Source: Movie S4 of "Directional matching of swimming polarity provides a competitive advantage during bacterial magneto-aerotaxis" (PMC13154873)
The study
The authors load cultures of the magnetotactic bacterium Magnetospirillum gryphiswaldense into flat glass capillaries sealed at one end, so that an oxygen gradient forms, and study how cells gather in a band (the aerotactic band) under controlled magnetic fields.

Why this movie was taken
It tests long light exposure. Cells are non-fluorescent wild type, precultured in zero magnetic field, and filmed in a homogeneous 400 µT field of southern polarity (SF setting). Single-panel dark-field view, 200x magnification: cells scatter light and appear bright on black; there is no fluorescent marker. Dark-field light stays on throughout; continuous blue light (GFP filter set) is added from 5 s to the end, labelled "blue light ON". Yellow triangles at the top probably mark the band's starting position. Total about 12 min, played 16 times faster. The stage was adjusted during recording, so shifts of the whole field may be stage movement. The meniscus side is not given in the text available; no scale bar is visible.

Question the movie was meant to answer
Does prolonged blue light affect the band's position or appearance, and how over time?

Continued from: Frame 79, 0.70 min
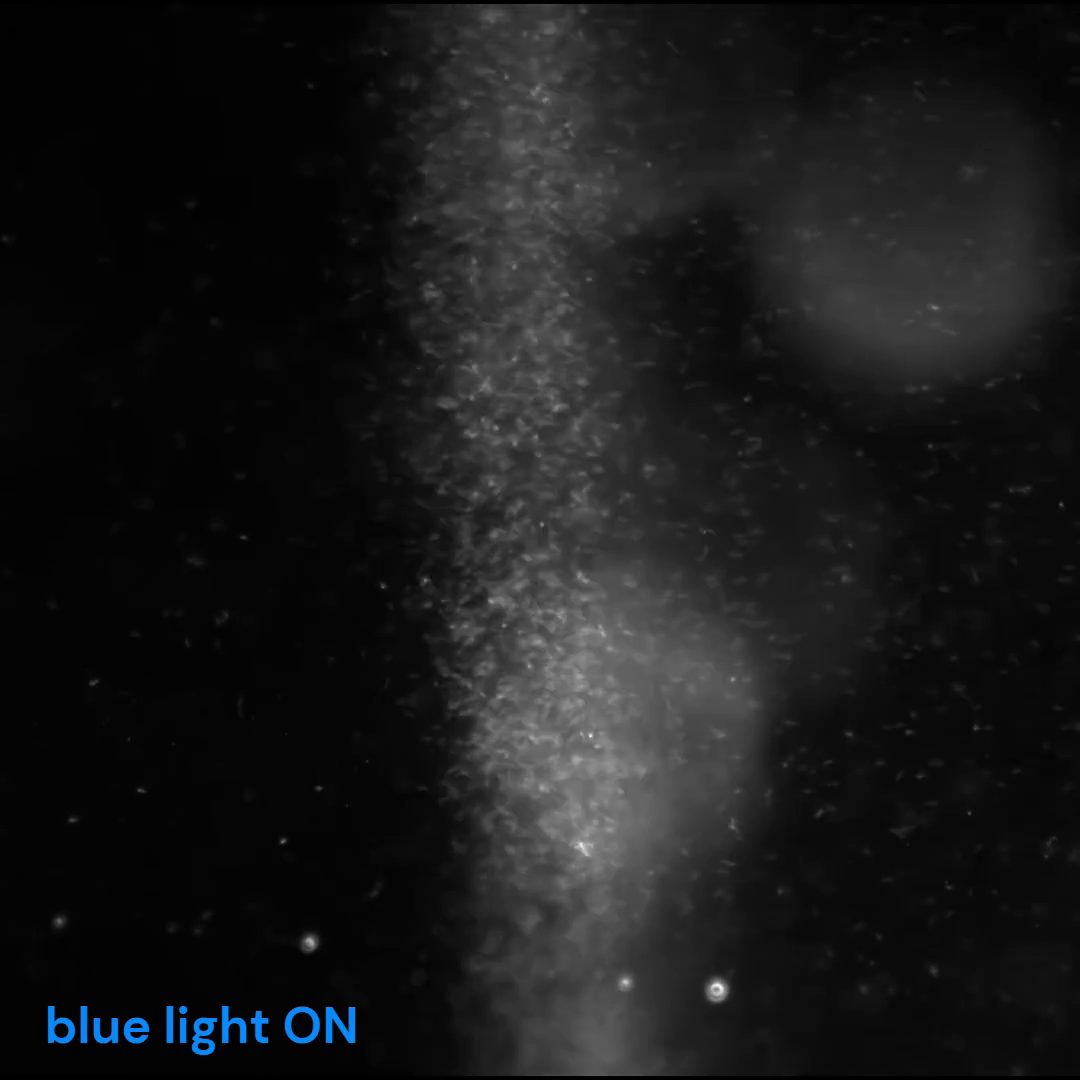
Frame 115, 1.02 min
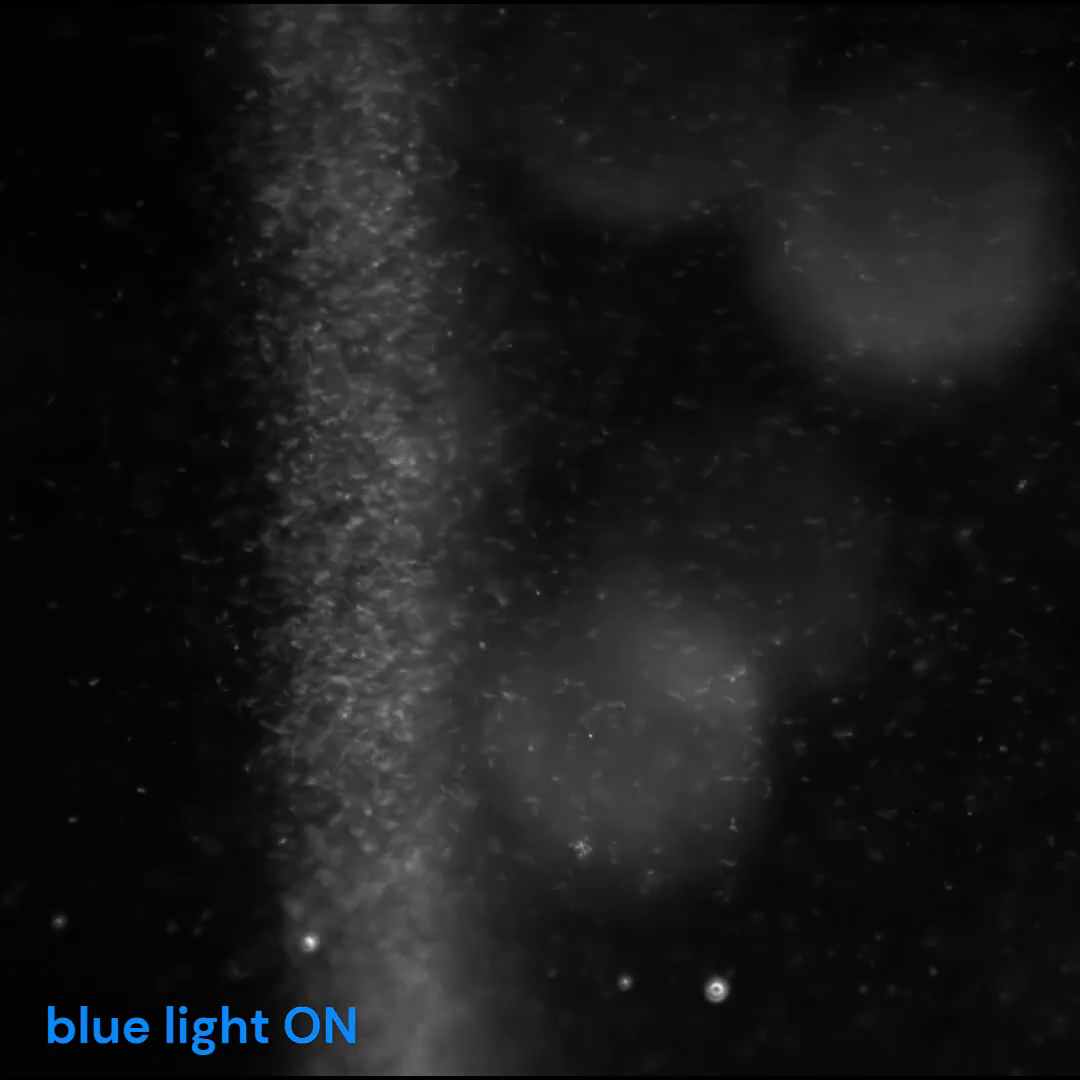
The band is still migrating toward the sparse left flank and has now clearly slowed. It advances a little under one width past fixed debris in 19 s, at about two-thirds of the speed of the last interval, with the smallest steps near the end. This fits a system relaxing toward a new balance between oxygen supply and the cells' uptake, whether the disturbance was a raised oxygen preference or faster consumption; no halt has occurred.

The band is also straightening. Its lower part gains more ground than its upper part, so less than a third of the original slant remains. The cells along the band therefore approach a front lying more squarely across the capillary, perhaps because the oxygen contour is reshaped as they move.

The band stays dense and similarly wide, and its leading edge has not loosened further, so progressive failure of reversals is unlikely. Its lower part dims as it leaves the hazy body behind, which need not mean cell loss. Scattered cells still occupy the vacated zone, many aligned across the band, so magnetic alignment persists there while aerotaxis has not gathered every cell.

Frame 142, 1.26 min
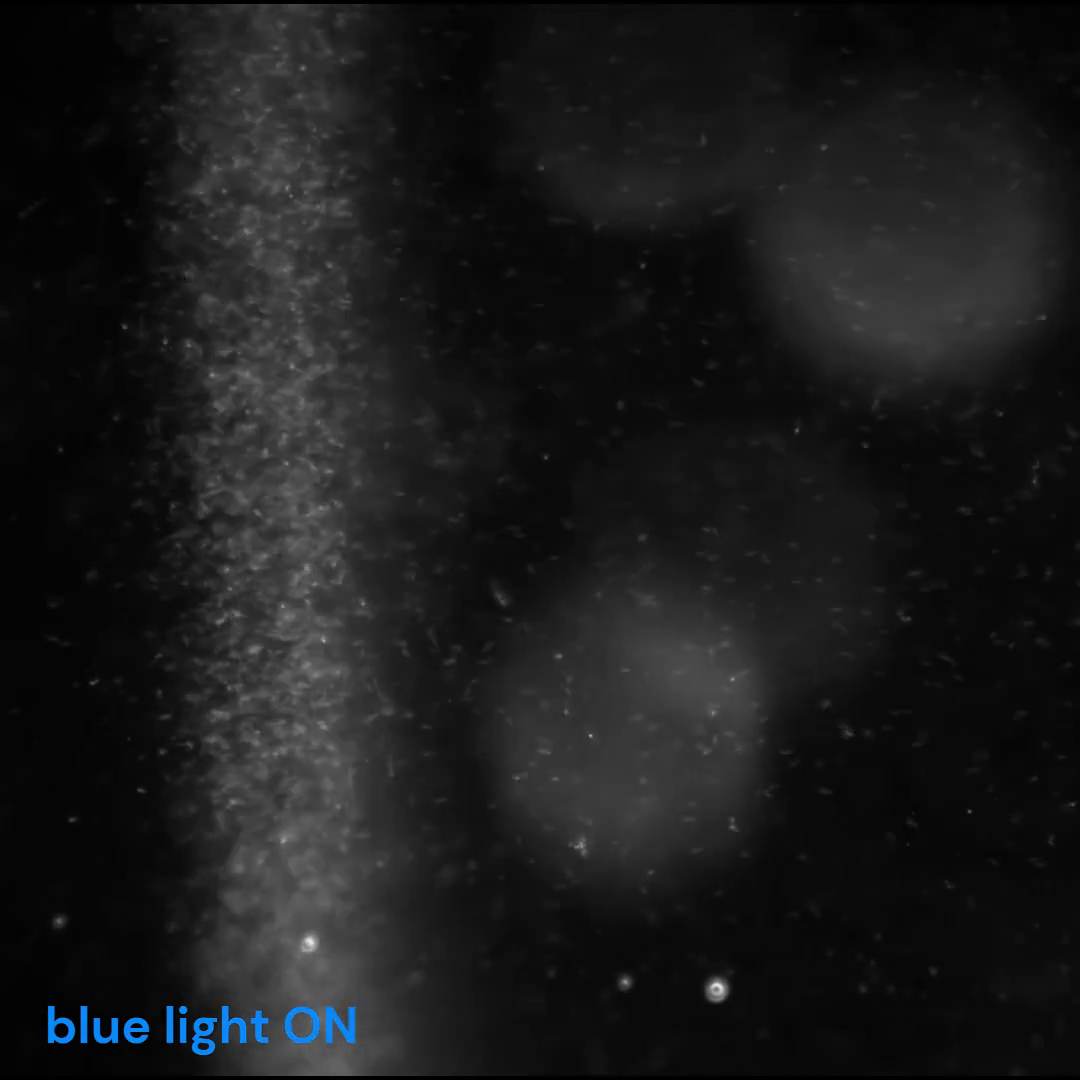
The band is still creeping toward the sparse left flank, covering a little under half its width past fixed debris in 14 s. The average rate is about two-thirds of that in the last interval, but cells advance fairly evenly throughout, without a plateau or return. Continued light therefore has not brought recovery so far. Oxygen diffusing slowly into a new profile around the displaced cells would give this long tail, but so could a drifting oxygen preference. Some of the slow movement may also be the drift already present before the light, which was about half as fast as the present creep.

Top and bottom move by similar amounts and the band stays about as dense and wide, so reversals still confine most cells. A bright particle once at the leading edge now lies well inside the band without moving, so the swimmers pass it, probably because it is stuck to the glass. The diffuse glow along the trailing side is probably band cells at another depth, suggesting that the oxygen contour is tilted through the capillary. Scattered aligned cells persist behind.

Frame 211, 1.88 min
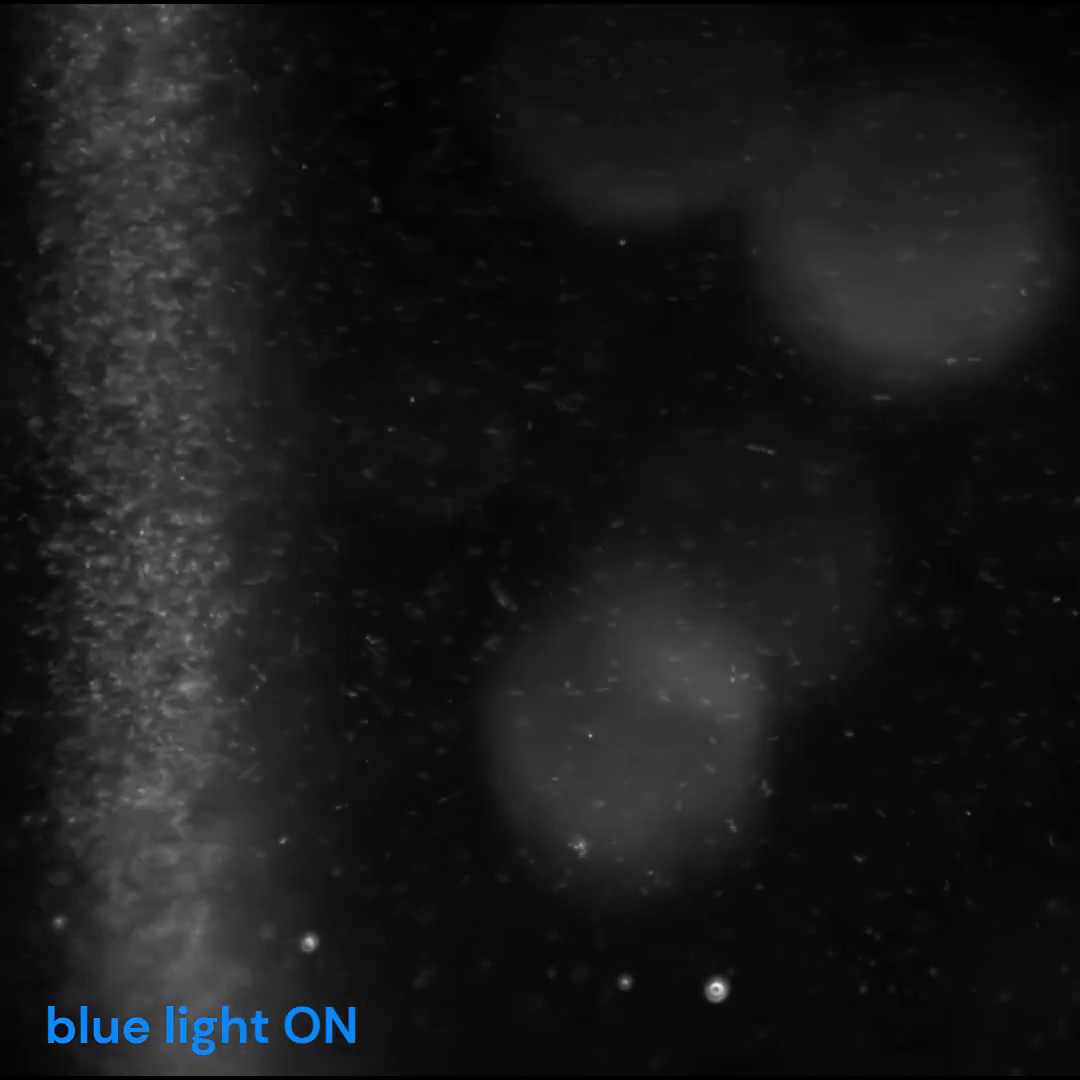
The band is still travelling toward the sparse left flank, advancing about three-quarters of its width past fixed debris in 37 s, at a lower average rate than before. The cells move in fairly even steps without halting or returning, so continued light has brought neither recovery nor a settled position. This long tail fits an oxygen profile relaxing slowly around a displaced band. It could also reflect a drifting oxygen preference, or the drift that preceded the light, which had a similar speed.

The population remains compact, so most cells evidently still swim and reverse, and prolonged light has displaced the band without dispersing it. The particle overtaken earlier now lies entirely behind the cells, confirming that it is fixed. The diffuse trailing glow has travelled with the band, supporting the idea that it comes from band cells at another depth. Individual cells remain poorly resolved in the lower band, probably for the same reason. Behind it, many scattered cells still lie along the presumed field axis, so their magnetic alignment persists.

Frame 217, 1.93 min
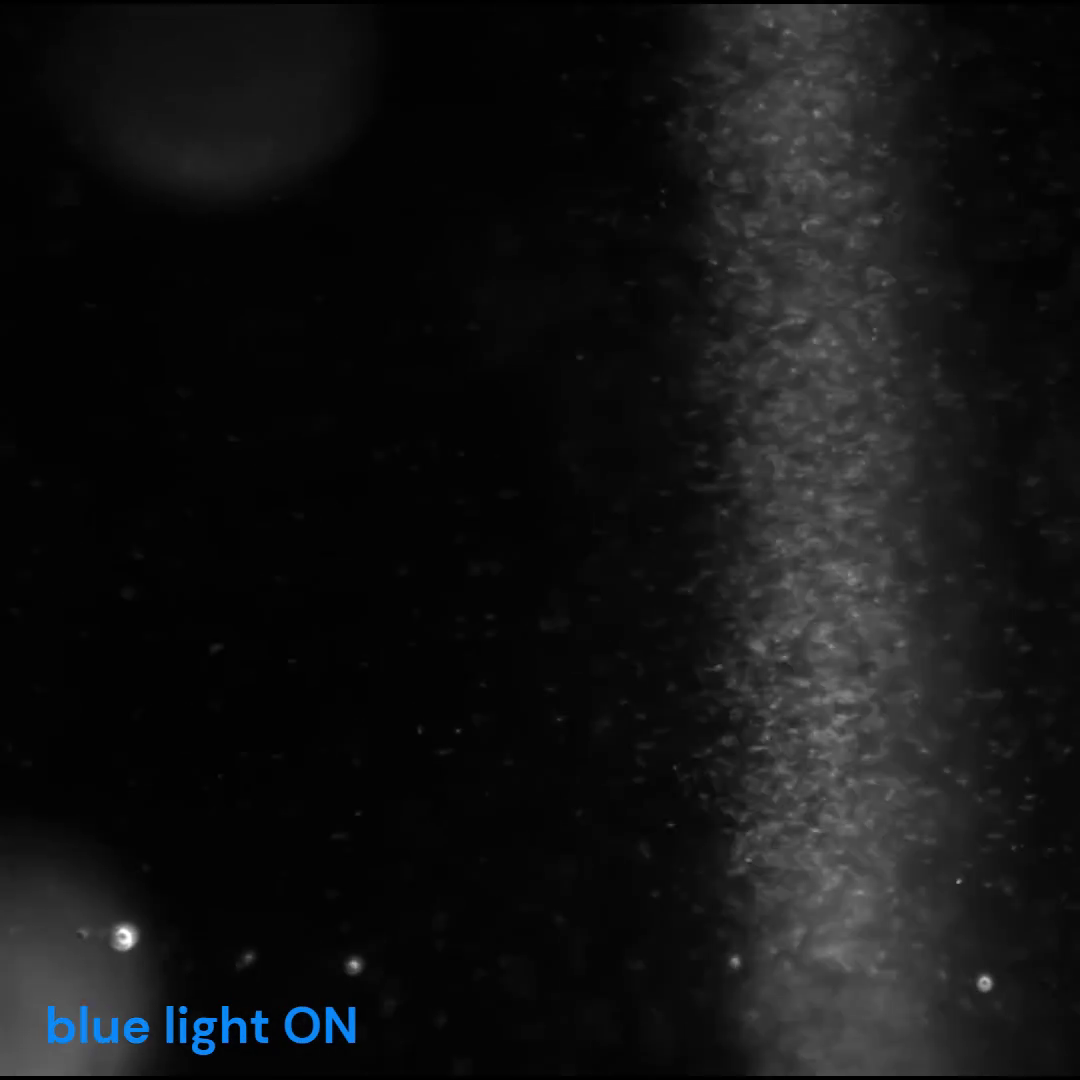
The band holds essentially the same position over this brief interval. Its large jump to the right is stage repositioning: a pair of stuck particles, one at the leading edge and one behind the trailing edge, shifted with the cells and kept the same spacing relative to them. The streaks lengthened briefly during the shift because of motion blur, so they do not indicate faster swimming. The interval is too short to tell whether the slow migration has stopped.

Recentring shows much more of the flank ahead, which holds only scattered, mostly faint cells beyond a thin fringe at the band's edge. No second accumulation or reserve of swimmers is visible there, so the displaced band is still the main population, and its reversals still confine it. In the study's wild-type recording with a known meniscus, the cell-poor flank is the meniscus side, so the cells here probably face the oxygen supply. Few cells would be expected to linger there if oxygen above the preferred level still turns them back.

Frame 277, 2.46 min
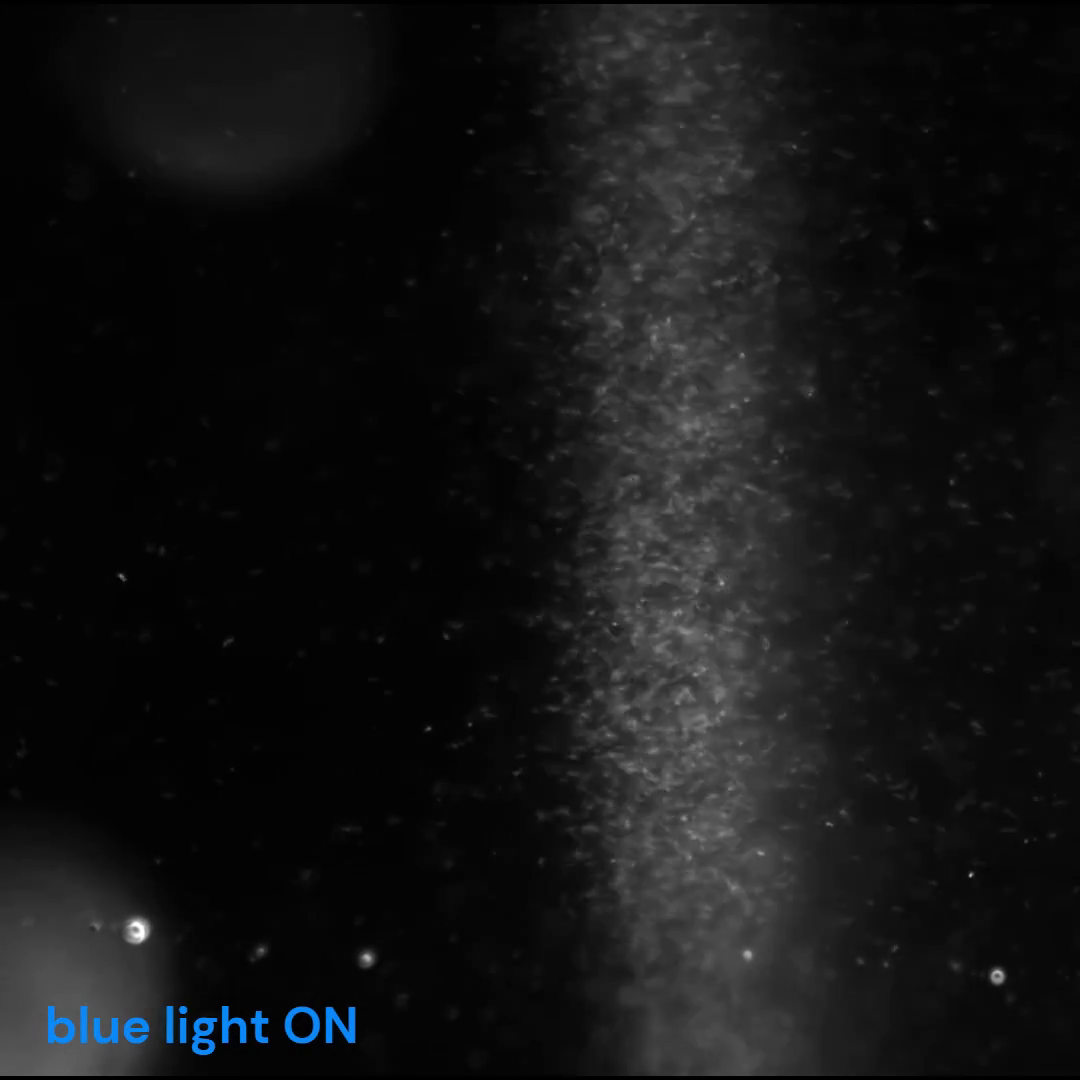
The band is still migrating toward the sparse left flank, so the hold in the last interval was not an endpoint. It advances about four-fifths of its width in fairly even steps, and a stuck particle that lay at its leading edge now sits in its trailing half. The average rate is about 40% higher than before the stage repositioning, so the deceleration has been interrupted. One possibility is that recentring put the band back in the middle of the excitation beam and brought fresh, unexposed cells and water into it, renewing the stimulus. If the blue light is uneven, the cells near the field's edge may have received less of it; neither was measured.

The cells remain gathered in a continuous band that now lies almost squarely across the capillary, so reversals still confine most of them. The band looks slightly fainter and marginally wider, and its flanks are more sprinkled with cells, which may mean weaker confinement, but focus and the newly exposed trailing zone could contribute. Many scattered streaks still lie across the band, so magnetic alignment largely persists.

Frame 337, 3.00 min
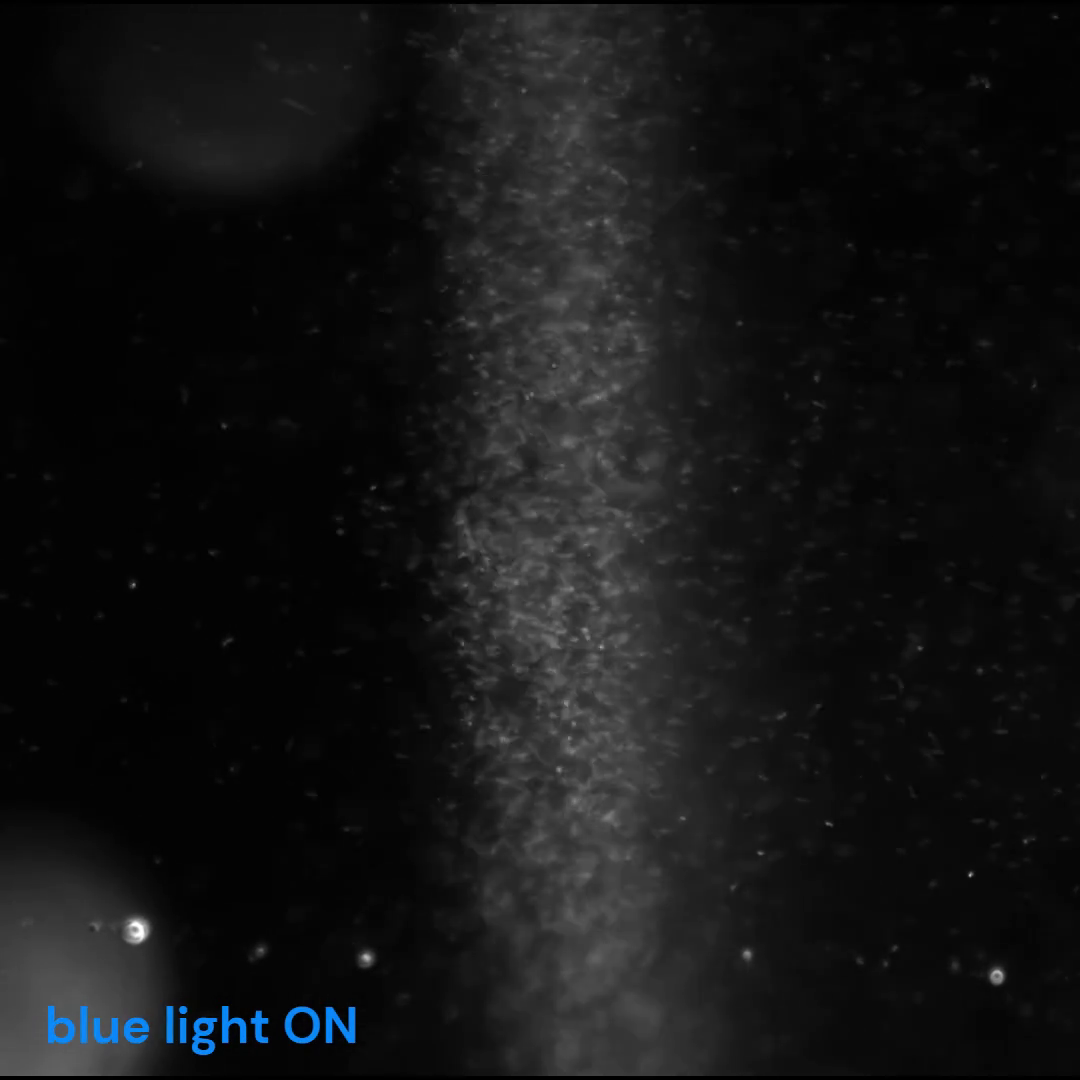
The band is still migrating toward the sparse left flank, with no halt or return. It gains a little over half its width, at about three-quarters of the rate in the last interval, and the particle that lay in its trailing half is now fully behind it. Such persistent travel suggests that the balance between oxygen supply and uptake is still shifting, with the cells probably drawing their preferred contour toward the meniscus side or tolerating more oxygen; background drift could contribute.

Most cells remain gathered with little change in width, so swimming and reversals still confine them. The band looks somewhat fainter, mainly in its lower part where cells blur into haze; its total scattered light has hardly changed, so cells lying out of focus are a better explanation than cell loss. Its leading edge has not obviously spread, which weakens the earlier suggestion of failing confinement.

Behind it, many cells remain dispersed, but several bright specks are unmoved in both frames, so not all of those left behind are swimmers; some are probably stuck cells or debris.

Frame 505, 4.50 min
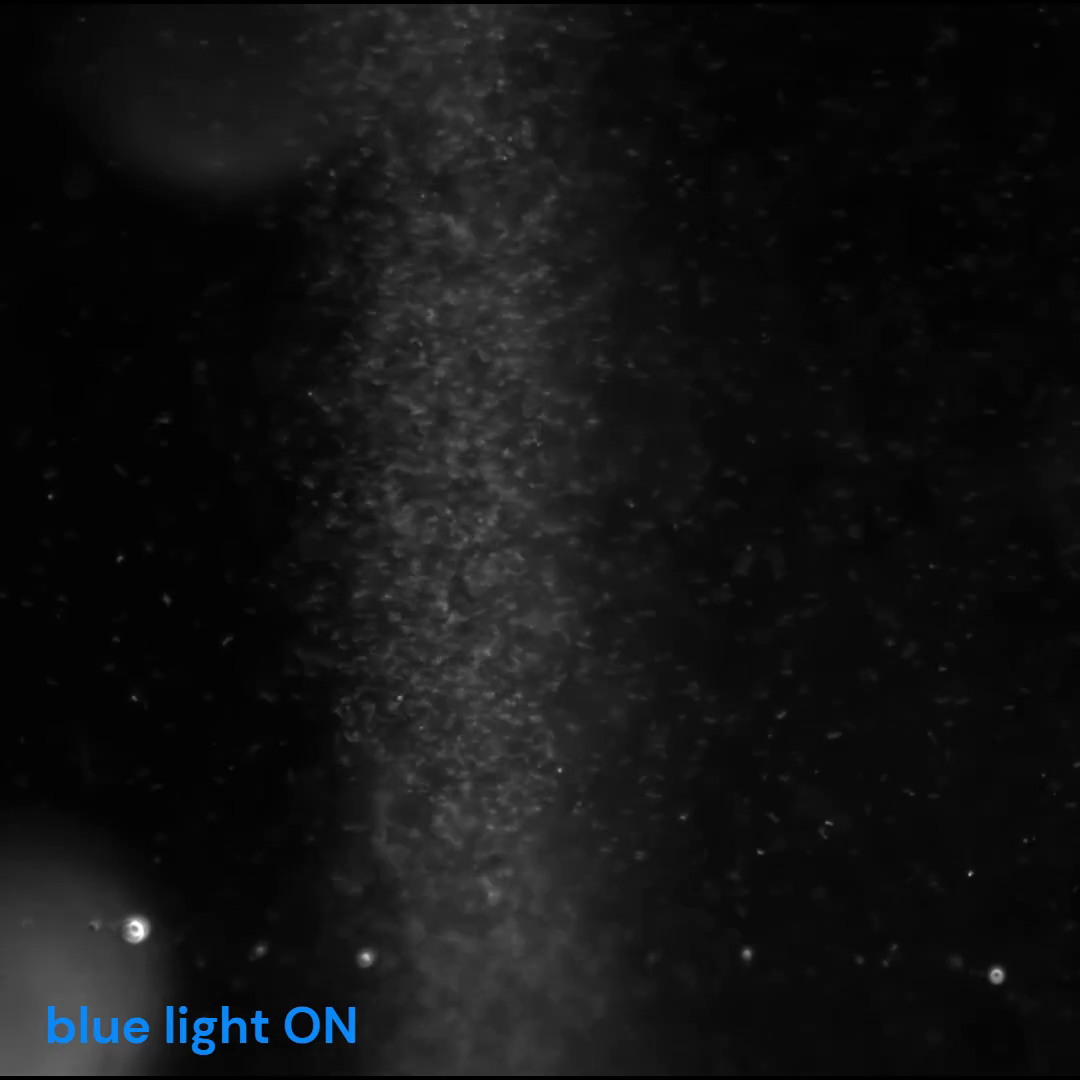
The band is still migrating toward the sparse left flank, but deceleration has resumed: it gains a little under half its width past stuck particles over a much longer interval than before, most of it in the first half-minute or so, with only tiny steps toward the end. The cells are approaching a position where oxygen supply from the probable meniscus side balances their uptake and their altered response, although there is still no clear halt or return.

The population is also becoming less concentrated. The crest of the band has dimmed by about a fifth and the band has broadened by about a tenth, while its total scattered light has fallen only slightly. Stuck particles stay equally bright and sharp, so weaker illumination or a general focus change is unlikely; spreading explains most of the dimming. A looser fringe of cells now precedes the leading edge. A raised upper oxygen limit would let cells swim farther before reversing, as would less precise reversals or a shallower gradient. Many streaks still lie across the band, so magnetic alignment largely persists, and most cells remain confined.

